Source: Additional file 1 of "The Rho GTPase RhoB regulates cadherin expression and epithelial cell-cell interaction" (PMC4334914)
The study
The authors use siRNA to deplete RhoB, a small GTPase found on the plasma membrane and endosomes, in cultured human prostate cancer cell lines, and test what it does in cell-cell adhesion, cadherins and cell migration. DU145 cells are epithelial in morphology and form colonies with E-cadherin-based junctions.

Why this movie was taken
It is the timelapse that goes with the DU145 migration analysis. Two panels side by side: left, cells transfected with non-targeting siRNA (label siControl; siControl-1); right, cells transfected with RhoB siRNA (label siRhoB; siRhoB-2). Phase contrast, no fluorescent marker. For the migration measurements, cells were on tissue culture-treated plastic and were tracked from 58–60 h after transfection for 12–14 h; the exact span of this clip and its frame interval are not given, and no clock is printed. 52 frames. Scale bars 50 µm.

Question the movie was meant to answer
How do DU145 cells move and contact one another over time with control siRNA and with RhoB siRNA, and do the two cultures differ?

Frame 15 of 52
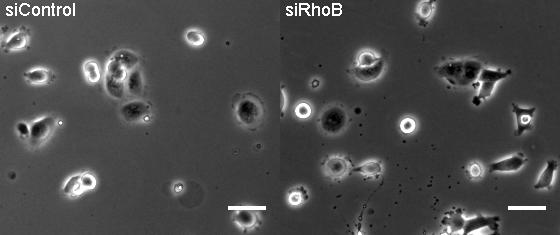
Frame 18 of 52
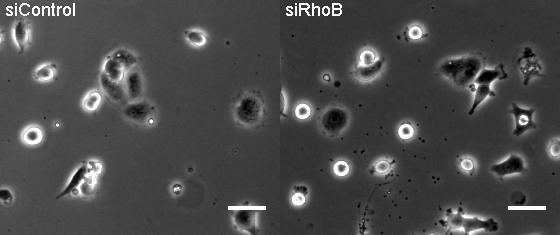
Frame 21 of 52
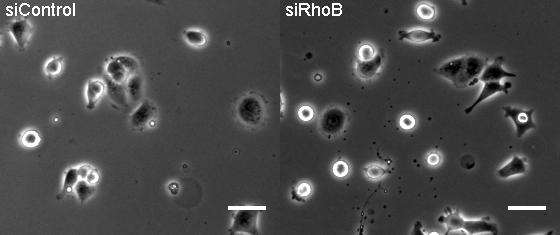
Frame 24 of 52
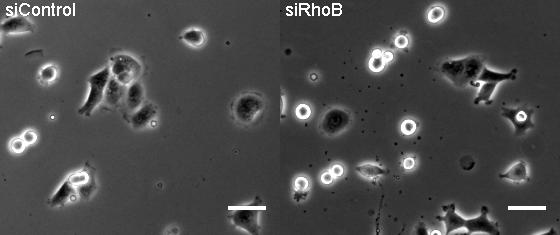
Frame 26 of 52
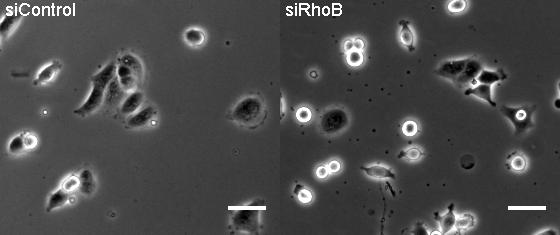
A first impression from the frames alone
Flat discoid cells round soon after being touched, and two divide about five frames later. Seen: the control disc is met by a small dark cell (14-15), is spherical by 17 and is two daughters by 22. The lower RhoB-depleted disc is met by a spindle-like cell (14-15), is spherical by 17 and is two cells by 22. The upper RhoB-depleted disc, flat for about 50 frames, is spherical by 52 as a round cell meets it. The untouched control disc at the far side stays flat. Against a simple trigger, the upper disc tolerated its angular neighbour from about frame 30, and the control disc began retracting before clear contact. Inference: these broad discs may be late-interphase cells, with contact timing coincidental or mechanically permissive. Mechanical input can promote mitotic entry in other epithelia.

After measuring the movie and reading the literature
Flat cells round for ordinary division near neighbours
Two isolated flat prostate cancer cells round up and divide and a third rounds up close to the time another cell meets them, but in two of these three the change starts before the named touch, so ordinary cell division with neighbours nearby explains it best, though too few cells were seen to prove that touch has no effect.

Whether contact causes these cells to round cannot be tested in this movie: there is one untouched disc, no cell-cycle marker and no controlled touch. What can be checked is the order of events.

Most animal cells on plastic retract their edges and become spheres before dividing. The first reader noted three flat DU145 cells rounding near the time another cell met them, while an untouched one stayed flat, and cautiously suggested coincidence or a mechanical nudge. The events are largely there. The control disc meets a dark body at frames 14-15, is a sphere at 16 and two cells at 22. The lower RhoB-depleted disc meets a neighbour at 12-15, is a sphere at 17 and two cells at 22, though it was already raised at frame 1. The upper RhoB-depleted disc is a sphere in the last frame. The far control disc stays flat.

Counting one overlooked flat cell in a pair, four of five flat cells round and three are seen to split. In none of the four is first change clearly preceded by a new touch. The control disc's lamella brightens from 19.8 +/- 1.6 to 32.6 at frame 12, with nothing within 16 px of its rim, and the visitor reaches it only at 14. The upper disc's dark body shrinks from 296 +/- 9 to 183 px by frame 50, before the round cell presses on it at 51. The lower disc's order is unresolved. The pair cell touches its partner from frame 1 and rounds only at 22-24. The delay to division, 4-8 frames in all four divisions timed, is simply time spent round.

Some evidence points the other way. All four cells had a neighbour touching by final collapse and the single untouched disc did not round. The upper disc had other neighbours from frame 29 on. The pair cell rounded just as its partner split. Help with the last step of rounding therefore remains possible.

Ordinary mitotic rounding with coincidental contact is the best account, about 85%, for these four cells only. Mitosis is inferred from paired daughters in three of the four. The paper uses the movie for migration and does not discuss this. Loss of adhesions in G2 before rounding is published, as is tension-driven mitotic entry in dense MDCK sheets. The 75-minute PC3 movie cannot test the idea. Nothing new is established, so interest is low.

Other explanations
1. Contact triggers mitotic entry (about 4%). For: 3 of 3 isolated discs that rounded met a cell near the time; 0 of 1 untouched rounded. Against: in the control disc nothing is within 16-20 px of the rim when its lamella changes; the latency from first contact ranges from negative to about 21 frames. The lower disc remains compatible, and the upper disc remains compatible if its earlier neighbours are counted.
2. Contact helps finish a rounding already under way (about 7%). For: the control disc is pulled into a triangle at 15 while abutted and is round at 16; the upper disc collapses fastest at 50-52 as the round cell arrives; the pair cell rounds while its partner splits. Against: no direct support, as no untouched disc rounds to give a comparison speed. Not excluded.
3. Retraction comes first and admits neighbours (1-2%). Compatible in order; the control visitor simply drifts past.
4. Non-mitotic rounding of a poorly attached cell, for the upper disc alone (about 2%; its fate is beyond the last frame). RhoB-depleted spindle cells round and respread repeatedly.
5. Image artefact: rejected. No splice or brightness jump, and shape changes are visible directly.

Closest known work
Nearest opened: PMC7617330. In dense MDCK sheets, stretch or higher tension on E-cadherin relieves a Wee1-dependent G2 delay and gives a burst of mitoses within about 1-2 h. Same: a mechanical input to the G2/M step. Differs: confluent sheet, imposed tension; low-density sheets gave no burst after release of space, and these cells are sparse. It cites Gudipaty et al. 2017 (stretch, Piezo1), which was not available.
PMC6122981 (opened): adhesions grow G1 to S and are dismantled in G2 before rounding, in HeLa and U2OS. Same: adhesion loss before rounding; differs: adhesion markers, no contact.
PMC10104879 (opened): mitotic cells weaken matrix adhesion and strengthen adhesion to neighbours; nothing on contact causing entry.
PMC10165398 (abstract only): partial adhesion loss makes interphase cells round. PMC9106588 (abstract only): CDK1-driven kindlin degradation.
Left as new: nothing established. One search for contact-preceded division found no such report, but this movie does not show it either.

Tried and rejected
Threshold segmentation lost the discs in many frames and was dropped. Patch tracking, radial lamella profiles and dark-body area replaced it; they register the visible roundings (brightness 57-70 at 16-17, dark area 0 at 52) and stay level or drift slightly darker in the untouched disc. A neighbour-distance count detects the known control contact at 14 but fails for the upper disc: it returns near-zero gap in 50 of 50 frames, including before any neighbour arrives, so it picks up the disc itself and was not used there. Control footprint area is unreliable at 5, 6 and 8 and contaminated by the visitor from 14. The upper disc's surrounding brightness includes neighbours' halos; its dark-body area may be slightly affected too, so shrinkage is secure from about 49-50 and only suggestive at 47-48.

